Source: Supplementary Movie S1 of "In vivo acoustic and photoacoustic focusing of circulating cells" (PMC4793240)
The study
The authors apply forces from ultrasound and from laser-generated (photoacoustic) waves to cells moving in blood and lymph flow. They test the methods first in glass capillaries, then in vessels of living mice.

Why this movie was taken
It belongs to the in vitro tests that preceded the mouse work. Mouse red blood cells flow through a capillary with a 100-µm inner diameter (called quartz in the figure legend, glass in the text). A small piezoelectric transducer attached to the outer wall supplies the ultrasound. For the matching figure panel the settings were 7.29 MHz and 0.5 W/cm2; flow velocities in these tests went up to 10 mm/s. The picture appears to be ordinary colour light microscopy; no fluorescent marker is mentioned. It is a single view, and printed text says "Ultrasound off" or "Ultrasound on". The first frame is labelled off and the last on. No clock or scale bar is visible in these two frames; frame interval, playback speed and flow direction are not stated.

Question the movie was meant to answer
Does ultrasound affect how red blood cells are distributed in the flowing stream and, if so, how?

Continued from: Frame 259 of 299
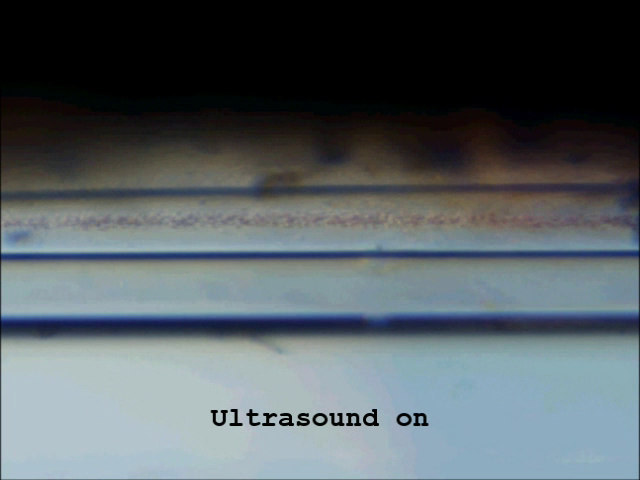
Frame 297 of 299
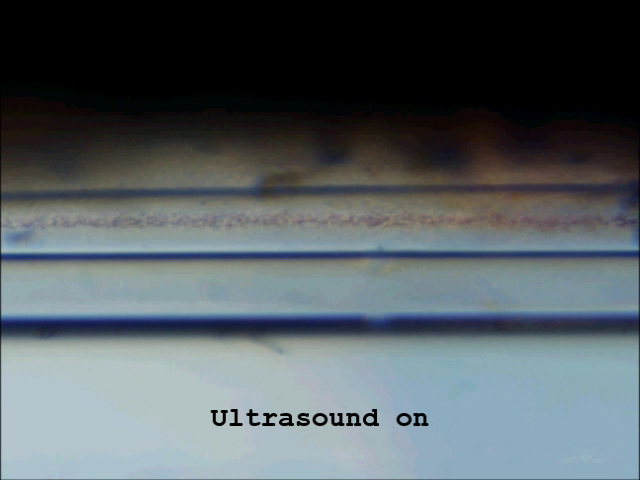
The ultrasound is still holding the red cells in the midline stream as the movie nears its end, with no visible change in its width or position. Their grain moves on between cell-poor margins while the fixed marks stay put. Thin and dense stretches still come and go near the clear strip, and no clump grows.

The cells also show no obvious damage. The stream stays grainy, and the fluid beside it takes on no spreading reddish tint, so there is no sign of widespread rupture. In another glass device, standing waves concentrated red cells, and living cells were reported to take no notable damage without cavitation (PMC8398087), but at a much lower frequency. Here flow would carry away both released haemoglobin and injured cells, and subtle membrane damage would not show.

The movie therefore answers its question: unevenly dispersed cells with sound off, a sustained central stream with sound on. Radiation force toward a pressure node remains the likeliest cause. The apparent cut hides the transition, and without a return to "off" the movie cannot show whether focusing reverses.

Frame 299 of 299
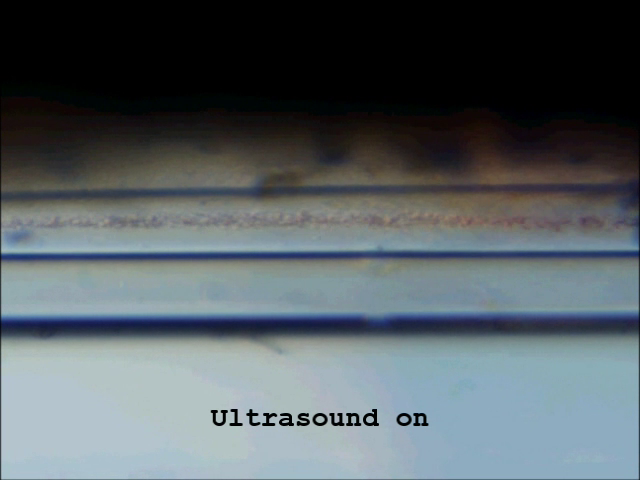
The red cells end the movie still focused on the midline, with no visible change in the stream's position or width. Their grain is almost repeated at first, probably a duplicated video frame, then rearranges in one step while the speck by the shaded wall and the dark patch near the clear strip stay put. Flow is therefore still replacing the cells. The short knots and gaps toward the redder end fit the uneven supply seen throughout and do not mark the onset of lasting aggregation.

The focus has thus held to the last frame without weakening. How far this carries over to a living vessel remains open: soft walls reflect sound less strongly than glass, so a standing wave, if that is the cause here, would probably be harder to establish, and denser blood would resist packing into so narrow a stream.

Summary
Mouse red blood cells flow through a 100-µm tube that stands in for a vessel. Drag carries them along it, always from the end with the dark patch toward the redder end. From frames 1 to 147, with ultrasound off, the cells are dispersed but lopsided: sparse beside the shaded wall and densest a little past the midline toward the other side. They advance about 5–8 µm per new frame, and their spread shifts by only 2–3 µm, away from the shaded wall. The label is missing at frame 149, with the cells still dispersed. At frame 150, labelled "on", they already form a stream near the midline, about a fifth of the bore wide, or a third with sparse fringes. Fluid has cleared mainly on the side where cells had been most abundant. The stream holds to frame 299 as new cells pass through it, now at a wide range of higher speeds. The likely cause is acoustic radiation force pushing dense, stiff cells toward a pressure node, balanced by crowding and collisions; half a wavelength at 7.29 MHz nearly matches the bore. The abrupt change almost certainly marks a cut, and no clock gives real times.

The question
Yes: with ultrasound on, red cells dispersed across the lumen become concentrated into a narrow midline stream while still flowing. Frames 1, 95 and 147 show the dispersed state, and frames 150, 209 and 299 show the focused one. The movie answers clearly whether the distribution changes and what form the change takes. It answers only partly how this comes about. The transition is hidden between frames 149 and 150, so focusing time is unknown, the flow rate may have been changed there, and no return to "off" tests reversibility. A standing-wave node is inferred, because the pressure field is not visible. One off-to-on sequence also cannot show how the effect depends on frequency, intensity or flow speed.

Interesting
1. The cells move differently with sound on. With sound off they advance 5–8 µm per new frame, with none detectably faster; with sound on, edge cells advance about 10 µm and some core cells probably near 40 µm. The sound may lift cells from a slow layer near a wall into faster fluid, or the pump rate or frame rate may differ between the two clips. Confidence is high that the motion differs and low about why. An uncut recording at constant, measured flow would test it.

2. Fast and slow cells appear to overlap in the same core, which fits a sheet seen edge-on, spanning the tube's depth, better than a thin round cord. The stream is also equally narrow along the whole view, with no converging funnel, so cells were probably focused upstream. Confidence is moderate for upstream focusing and low to moderate for the sheet, since streaming could also vary the speeds. Filming the switch-on along the tube and from a second, perpendicular angle would settle both.

3. The focused cells form a continuous, uneven stream without growing clumps. Small dark features persist along its slower edges, but core features break up within a frame or two, probably because cells overtake one another. Crowding may therefore not make them aggregate. Confidence is moderate, since single cells are barely resolved. High-speed imaging in plasma and in saline, with sound switched on and off, would test this.

